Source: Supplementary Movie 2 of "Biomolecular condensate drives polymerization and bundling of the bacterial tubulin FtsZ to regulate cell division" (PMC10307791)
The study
The authors study PomX and PomY, two proteins that help place the division site in the rod-shaped bacterium Myxococcus xanthus. They examine how each protein assembles, alone and together, in cells and with purified proteins. Earlier electron microscopy had shown that PomX self-assembles into filaments.

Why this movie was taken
It belongs to the test-tube experiments combining the two proteins; there are no cells in the picture. Purified PomX-A488 (4 µM; about 30% of the PomX carries the Alexa 488 dye) and PomY-mCh (4 µM, fused to mCherry) were mixed in buffer with 4% PEG8000, a crowding agent that mimics the crowded cell interior. Confocal fluorescence in a glass-bottom chamber at about 23 °C. Left: PomX-A488 (cyan). Middle: PomY-mCh (magenta). Right: overlay. Per the figure legend, the time-series is from 10 min after mixing. The printed clock runs from 0.0 to 8.2 min over 39 frames. Scale bars 5 µm.

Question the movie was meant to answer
How are PomX and PomY arranged relative to each other, and do the position and shape of the structures in each channel change over time?

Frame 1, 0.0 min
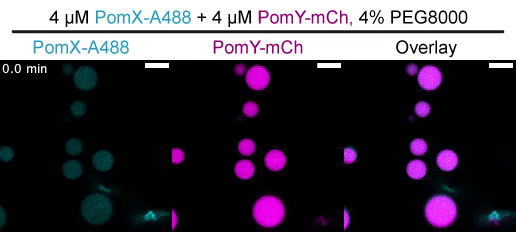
PomX and PomY, together with the ATPase PomZ, form a cluster that moves over the *Myxococcus* nucleoid to midcell and there promotes assembly of the FtsZ division ring. In other work, PomX self-assembles into filaments and serves as the cluster's scaffold, while PomY binds PomX and helps recruit FtsZ. Here only purified PomX and PomY are present, with PEG standing in for cytoplasmic crowding, so any organisation must come from these two proteins and the crowder. The experiment asks whether they mix or keep separate forms, and whether those forms move, fuse or reshape.

Ten minutes after mixing, PomY has already condensed into smooth, round bodies, mostly about 3–6 µm across, with little signal in the surrounding solution. Their roundness suggests liquid droplets shaped by surface tension, though one frame cannot show fluidity. PomX is spread evenly and weakly through the same droplets, suggesting that it partitions into them, assuming little mCherry bleed-through. PomX is also assembled outside them, in a short streak beside the largest droplet and a brighter irregular clump nearby, probably bundled filaments. The clump carries only faint PomY and the streak none detectable, so at this point most visible PomY is in droplets rather than on these PomX structures.

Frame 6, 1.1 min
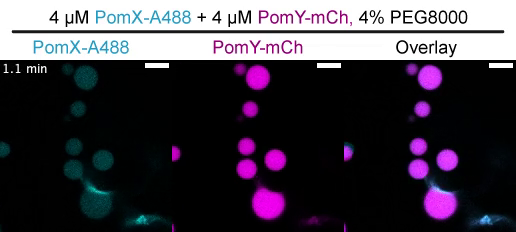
A PomX filament bundle has docked onto the largest PomY droplet and is deforming it. The earlier streak left the focal plane; PomX then reappeared on the droplet's near edge by about 0.6 min, and by 1.1 min formed a bright curved band reaching toward a neighbouring droplet. It may be the same bundle, but the gap leaves that open. Under the band, the droplet's round outline has become a shallow dent with a raised shoulder, and faint PomY extends along the bundle. The droplet has also shifted about 1.5 µm toward the bundle, and the neighbour has edged toward it. Untouched droplets stay round.

This supports a deformable, liquid-like PomY phase that probably wets PomX through direct binding, with adhesion pulling against surface tension. In other work PomY binds and bundles PomX filaments [PMC7993993]. A drifting bundle simply pressing on the droplet could also contribute.

On the outlying clump, faint PomY now follows the PomX outline, so the two were probably together from the start, and the slight offset between them at 0.0 min came from motion between channel exposures.

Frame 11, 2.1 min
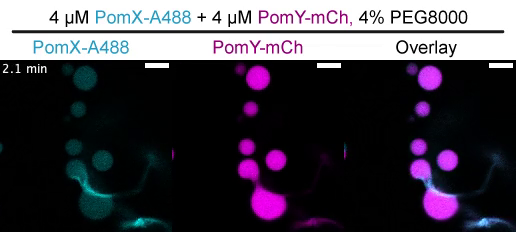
The PomX bundle now tethers two PomY droplets together. Its forked end reached the smaller neighbour by about 1.3–1.5 min, and that droplet then shifted slightly toward it. By 2.1 min the droplet has lost its roundness and is drawn out where it meets the bundle, while the large droplet's shoulder rises toward it as a peak. PomY forms a faint neck along the PomX between them, but the two bodies have not merged. Droplets without visible PomX contact stay round, and most are nearly still; only one at the edge of the field wanders by a micron or two, as a body loose in the solution would.

Drawing out a second droplet is hard to explain by a bundle merely pressing, so this favours adhesion: PomY probably wets the filaments through binding to PomX, and capillary forces pull the droplets along them. Bundle motion could still add tension.

Beyond the large droplet, the bundle continues as a thin bent strand to a diffuse PomX patch, both carrying faint PomY. The strand emerged gradually from about 1.5 min, more likely by drifting into focus than by growing.

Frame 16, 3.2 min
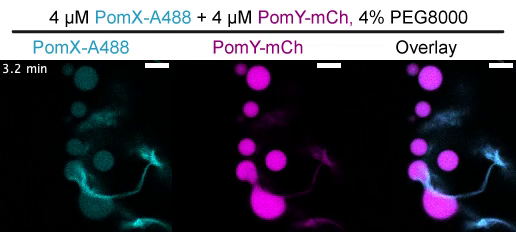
More of the PomX filament network is settling into the imaged layer, and PomY comes with it. The strand beyond the large droplet brightens and sharpens along nearly the same path, and its diffuse end resolves into a branched clump. From about 2.6 min a separate hazy PomX patch appears beside the upper small droplets, gaining texture by 3.2 min. Blur sharpening in place fits sinking into focus better than filament growth, and the authors' own description is that this bundle sediments from the solution into the focal plane. Droplet cross-sections barely change, so a general focus shift is unlikely. Faint PomY brightens on both PomX structures, suggesting that it coats filaments even away from droplets.

The tethered droplets stay almost in place but keep deforming. The large one lengthens toward the bundle, its length-to-width ratio rising from about 1.3 at 2.1 min to 1.4, and the PomY signal in the PomX-lined neck strengthens to about half that inside the droplets, although blur from the two bodies adds to it. PomY is therefore probably still creeping along the filaments, with adhesion winning slowly over surface tension. Nearby free droplets remain round, so deformation still tracks PomX contact.

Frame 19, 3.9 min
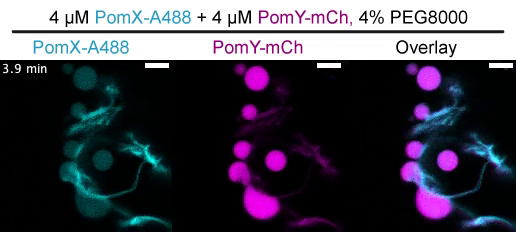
The PomX network is catching more PomY droplets and linking them into one connected assembly. The hazy PomX patch has resolved into roughly parallel, frayed bundles, one of which now meets the upper small droplet; that droplet has moved about half a micron toward it. PomX also lines the facing side of the droplet above the tethered pair, nearly joining the band that runs down to the largest droplet. These changes are gradual and fit bundles settling into focus, though further bundling remains possible.

The tethered pair and the newly lined droplet shift about 1–2 µm in the same direction, while the free round droplet beside them barely moves. Bulk flow should have carried that one too, so the PomX network is probably dragging its attached droplets as a unit. The lined droplet has begun to flatten along its PomX band, whereas the upper small droplet is still round at first contact, so deformation seems to build up after contact rather than come at once. Faint PomY follows the resolved branches, supporting filament coating, yet the tethered pair remains unmerged.

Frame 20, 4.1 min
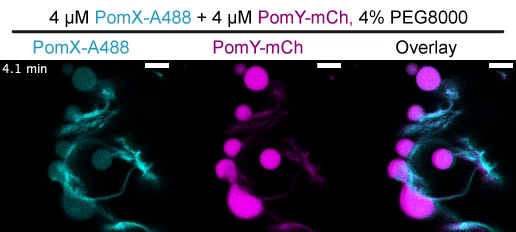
The PomX network and its attached PomY droplets lurch together, the fastest shift since the last note, and the network reaches the droplet that had been free. The largest droplet moves about 3.5 µm and its tethered partner nearly 3 µm, keeping their PomX-lined neck and spacing; the strand keeps its kink. PomX bundles therefore probably act as a stiff, load-bearing scaffold. PomX and PomY are offset across the moving assembly, probably from motion between channel exposures.

The formerly free droplet moves only about 1 µm. The branched clump travels about twice as far and closes the gap, so one frayed PomX branch now touches or nearly touches the droplet's edge. The droplet stays round, so adhesion is not yet shown; the branch may have nudged it.

Displacement fades toward the uppermost large droplet, which stays put, as expected of a network pivoting or shearing about its slower upper end. Uneven flow could give the same gradient, but the formerly free droplet moves only about half as far as the network on either side of it. Smooth flow alone does not explain that, unless this droplet is held by the glass beneath it.

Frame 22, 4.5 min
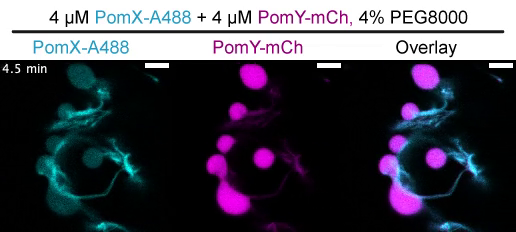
Two PomY droplets now appear to fuse, the most direct evidence yet that this phase is liquid. The uppermost large droplet and the small one beside it were still distinguishable at 4.3 min. By 4.5 min they form one smooth oval, about 1.2 times as long as wide, elongated along the line that joined them and evenly filled in both the PomY and PomX channels. Surface tension is probably rounding it up, and the PomX partitioned inside goes with it. No PomX bundle is visible at their junction, but a hazy PomX patch has come up against the opposite side of the large droplet, so this pair is not wholly free of filaments. The tethered pair, by contrast, has stayed two bodies for minutes, so its PomX scaffold may hold it apart, although its PomY neck now looks thicker.

The upper small droplet on its bundle also enlarges abruptly after 4.3 min, its cross-section growing by about a third. It has probably swallowed another droplet, perhaps the tiny neighbour last seen around 3.9 min, but the joining itself is not in view, and settling in the focal plane could contribute.

The network keeps sliding the same way, carrying the tethered pair and clump about 2.5 µm, with less movement toward the top. The PomX clump closes further on the formerly free droplet, which moves about half as far and stays round, so contact there still shows no clear wetting.

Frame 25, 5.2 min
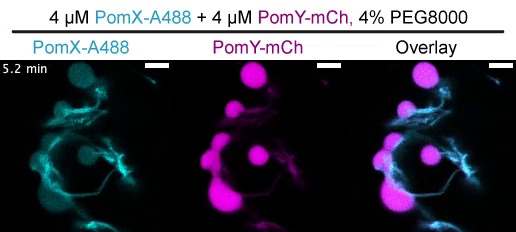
The fused PomY droplet at the top relaxes like a liquid but stops short of a sphere. Its length-to-width ratio falls from about 1.24 to 1.10–1.13 by 4.9–5.2 min, and the remaining elongation points toward the PomX patch against its lower side. In the authors' movie of PomY alone, fused droplets of the same size, about 5 µm, become round within roughly 16 s, so slow relaxation is an unlikely reason for the residue; adhesion to the patch is more likely. The droplet's faint PomX stays evenly spread.

A second joining begins on the PomX scaffold. The PomX-lined droplet above the tethered pair first flattens and spreads along its band, then closes its gap with the upper member by about 4.9 min, and by 5.2 min a PomY bridge links them along the side lined by PomX. Filaments probably bring droplets together by drawing PomY along them. This chain still has a lobed outline; optical overlap could exaggerate the bridge.

The network's sliding slows to about 1.5–2 µm over this interval. The formerly free droplet, moving slightly less, now meets a PomX branch and is very slightly drawn toward it. The upper small droplet is more clearly drawn toward its bundle, consistent with wetting that builds up after contact.

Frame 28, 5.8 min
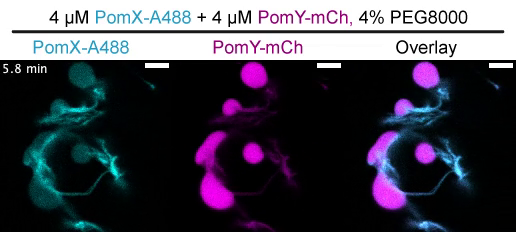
The two PomY droplets that were bridged on the PomX scaffold now coalesce. The notch between them becomes shallow by 5.4 min and is nearly gone by 5.6 min, leaving one continuous body, so the bridge was a real junction rather than optical overlap. This body ends as an elongated crescent spread along the curved PomX band, more than twice as long as wide, whereas the fused droplet at the top, with PomX against only one side, is close to round. Surface tension erases the lobes within tens of seconds, while wetting of the filaments probably sets the final outline: PomX permits fusion here but apparently resists rounding. PomY alone rounds up faster than this in the authors' companion movie, though relaxation here may be unfinished.

The crescent and the largest droplet remain distinct, but PomY in the PomX-rich neck between them has built up to more than half the signal inside the droplets. The network slides about 1.5–2 µm further, slowing after 5.4 min, and its strand keeps its kink, as expected of a stiff scaffold. The formerly free droplet moves about 1 µm and is becoming oval, its length-to-width ratio rising from about 1.07 to 1.13 and its edge drawn out on the side facing the PomX branch. Contact alone therefore does not guarantee rapid wetting, but slow wetting has probably begun.

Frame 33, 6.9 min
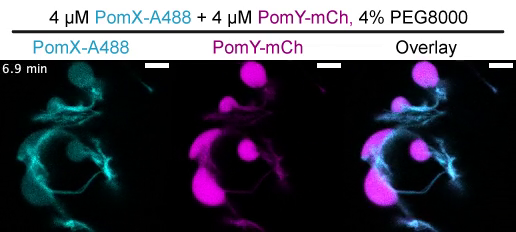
The last free PomY droplet continues to wet PomX. It was already slightly oval at 5.8 min, and by about 6.7–6.9 min its contact side is drawn into a blunt point where the filaments meet it, with a length-to-width ratio near 1.2. Wetting that builds over minutes after contact suggests PomY spreads slowly here, probably because few filaments reach the droplet or its PomX binding sites take time to engage; viscosity alone is less likely, since PomY alone fuses and rounds within seconds in the authors' companion movie. This weakens the idea that the branch merely nudged the droplet. The upper small droplet likewise stays pulled toward its bundle.

The fused body on the scaffold does not round up. Its outer edge smooths into one arc while its upper tip stays drawn out along the PomX band, so incomplete relaxation is a less likely reason for its shape than adhesion to the filaments. Its PomX-rich neck still separates it from the largest droplet.

The lower network slides only about 1.5–2 µm, slower than before, with its kinked strand preserved. A separate PomX streak with no visible link to the network drifts the same way over a shorter distance and keeps its length.

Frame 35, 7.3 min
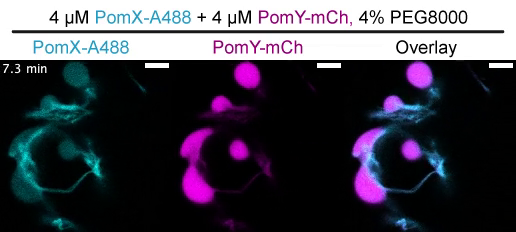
The PomX–PomY assembly now mostly moves as one piece, with its wetted shapes held. The crescent stays spread along the PomX band, a notch and PomX-rich neck still separate it from the largest droplet, and the strand keeps its kink while being carried about 2 µm, most of it in a sudden lurch after 7.1 min. This persistence suggests the filaments set a lasting shape for the liquid PomY.

The separate PomX streak, with no visible link to the network, shifts nearly 2 µm the same way, and the uppermost droplet moves over 1 µm. Graded bulk flow or sample drift therefore probably explains much of this motion, so network dragging need not be its cause. The streak's faint far end also begins to extend, which fits a filament tilting into focus.

The curved PomX link beneath the uppermost droplet and the upper branches of the clump fade, with their faint PomY, most likely by tilting out of focus rather than disassembling. As the branch at the formerly free droplet fades, the droplet's point looks blunter, but it stays as elongated as before, at about 1.16 times as long as wide, and still leans toward the PomX. Its wetting therefore probably persists, with part of the contact out of the focal plane.

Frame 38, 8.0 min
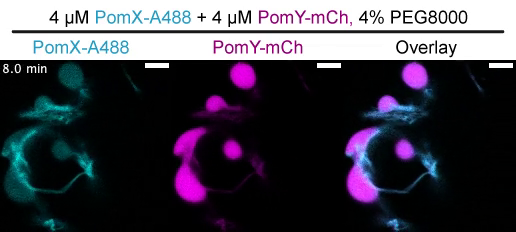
The PomX–PomY assembly holds a near-steady form, with PomY still liquid-like in outline but shaped by its filament contacts. The crescent remains spread along the PomX band, the filament-lined neck still separates it from the largest droplet, and the upper small droplet stays drawn toward its bundle. Fusion has gone no further, so adhesion to PomX probably balances surface tension; PomY alone would have rounded up many times over by now, to judge from the authors' companion movie.

Droplets and filaments all drift the same way, about 1 µm near the top and 1.5 µm lower down, slowing steadily after the lurch that ended at 7.3 min. Even the separate PomX streak takes part, which again favours gentle graded flow or sample drift over pulling by the network. The streak's faint tail lengthens to about 5.5 µm as it turns, while its bright end stays the same size, which fits tilting into the imaged layer better than growth. The strand's kink survives, as expected of stiff bundles.

The formerly free droplet stays oval toward the frayed PomX branch, and the uppermost droplet stays elongated toward its nearby PomX patch, each close to 1.2 times as long as wide. Weak, lasting wetting could explain both, although direct contact is not clear in this plane.

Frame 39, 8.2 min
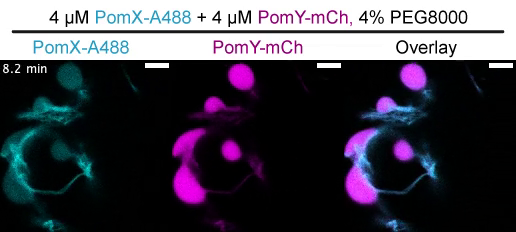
The PomX–PomY assembly changes almost nothing in shape over these last seconds. Droplets and filaments drift together by only about 0.2–0.5 µm, with no new fusion or contact. The crescent stays spread along its PomX band, the filament-lined neck still separates it from the largest droplet, and the strand keeps its kink. The apparent trimming of the crescent's outer tip comes from reaching the edge of the field.

The uppermost and formerly free droplets remain slightly oval toward nearby PomX. Both lean the same way, but the upper small droplet between them leans differently, toward its own bundle, and the shapes hold as the drift dies away. Shear or imaging distortion would act on all alike, so weak wetting is the better explanation.

Across the movie, PomY behaves as a liquid that fuses, stays round when free and holds non-spherical shapes on PomX bundles, which also carry a faint PomY coat. PomX is faint inside droplets and concentrated in stiff filaments. Direct binding probably drives this wetting. In cells, PomY condenses within a meshwork of PomX filaments, which are more compact and bent when PomY is present [PMC11725790]; these long, stiff bundles show the same affinity in a simpler setting.

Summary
PomY forms liquid droplets, while PomX is mostly concentrated in stiff filament bundles and is faint inside droplets. PomY probably binds and wets the bundles, so adhesion competes with the surface tension that keeps free droplets round. At 0.0 min the droplets are round and little filamentous PomX is in focus. By 1.1 min a PomX bundle meets and dents the largest droplet, and by 2.1 min it also draws out a neighbour. From about 2.6 to 3.9 min more PomX network appears, carrying faint PomY, by settling into focus according to the authors, while the tethered droplets go on deforming slowly. At 4.1–4.5 min the assembly shifts quickly. Two droplets with no PomX bundle between them fuse by 4.5 min and relax to about 1.1 times as long as wide by 5.2 min, staying slightly drawn toward a PomX patch on one side. Two PomX-lined droplets join between 4.9 and 5.8 min but form a crescent, which persists to 8.2 min. The last free droplet, met by a PomX branch at 4.1–4.9 min, slowly becomes oval and stays so. Much of the later movement is shared by an unconnected PomX streak, so it is probably flow or sample drift.

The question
The movie answers the arrangement clearly: PomY is concentrated in droplets, PomX in filaments, and the two overlap. PomX is faint throughout droplets, PomY faintly coats filaments, and droplets sit against bundles (3.2, 4.5 and 6.9 min). Both channels change position and shape. Droplets that contact PomX deform, and some fuse (0.0 versus 3.2 min; 4.5 versus 6.9 min), whereas the filament strand largely keeps its kinked shape while moving (4.5–8.2 min). The causes are answered only partly. One focal plane cannot by itself separate filament growth from settling, although the authors describe settling, and shared drift obscures any pulling. Direct binding is inferred here; other work shows that PomY binds and bundles PomX filaments [PMC7993993]. This movie has no single-protein control, but in the authors' movie of PomY alone, fused droplets of similar size become round within about 20 s, so the lasting shapes here do depend on something besides PomY, most simply the PomX.

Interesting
1. The end shape of a fusion seems to follow how much PomX the droplet touches: PomY alone becomes round, the pair with PomX on one side stops at a ratio of about 1.1–1.2, and the pair spread along a band stays a crescent for over two minutes. Filaments may set condensate shape. I am fairly confident of the difference, less so of the cause, with one example of each on PomX. Test: 3D imaging of many fusions at varied PomX concentration, and PomY FRAP on and off bundles.

2. PomX inside droplets stays diffuse beside bright bundles. PomY may hold it unassembled, or it may form filaments too small to resolve. Confidence is low to moderate, because residual bleed-through could contribute. Test: single-label controls, PomX FRAP and cryo-electron tomography of droplets.

3. Wetting is slow compared with fusion: the formerly free droplet's length-to-width ratio climbs from about 1.03 at 4.3 min to 1.2 at 6.9 min and stays there, and the tethered droplet also lengthens over minutes, although free PomY relaxes in seconds. Spreading may be limited by how many filaments reach the droplet, or by binding sites already occupied by PomY, rather than by viscosity. Confidence is moderate for the slow rise and low for the cause, since contact may lie partly out of plane. Test: bring droplets to bundles with optical tweezers, using PomY-coated, bare or binding-deficient filaments.

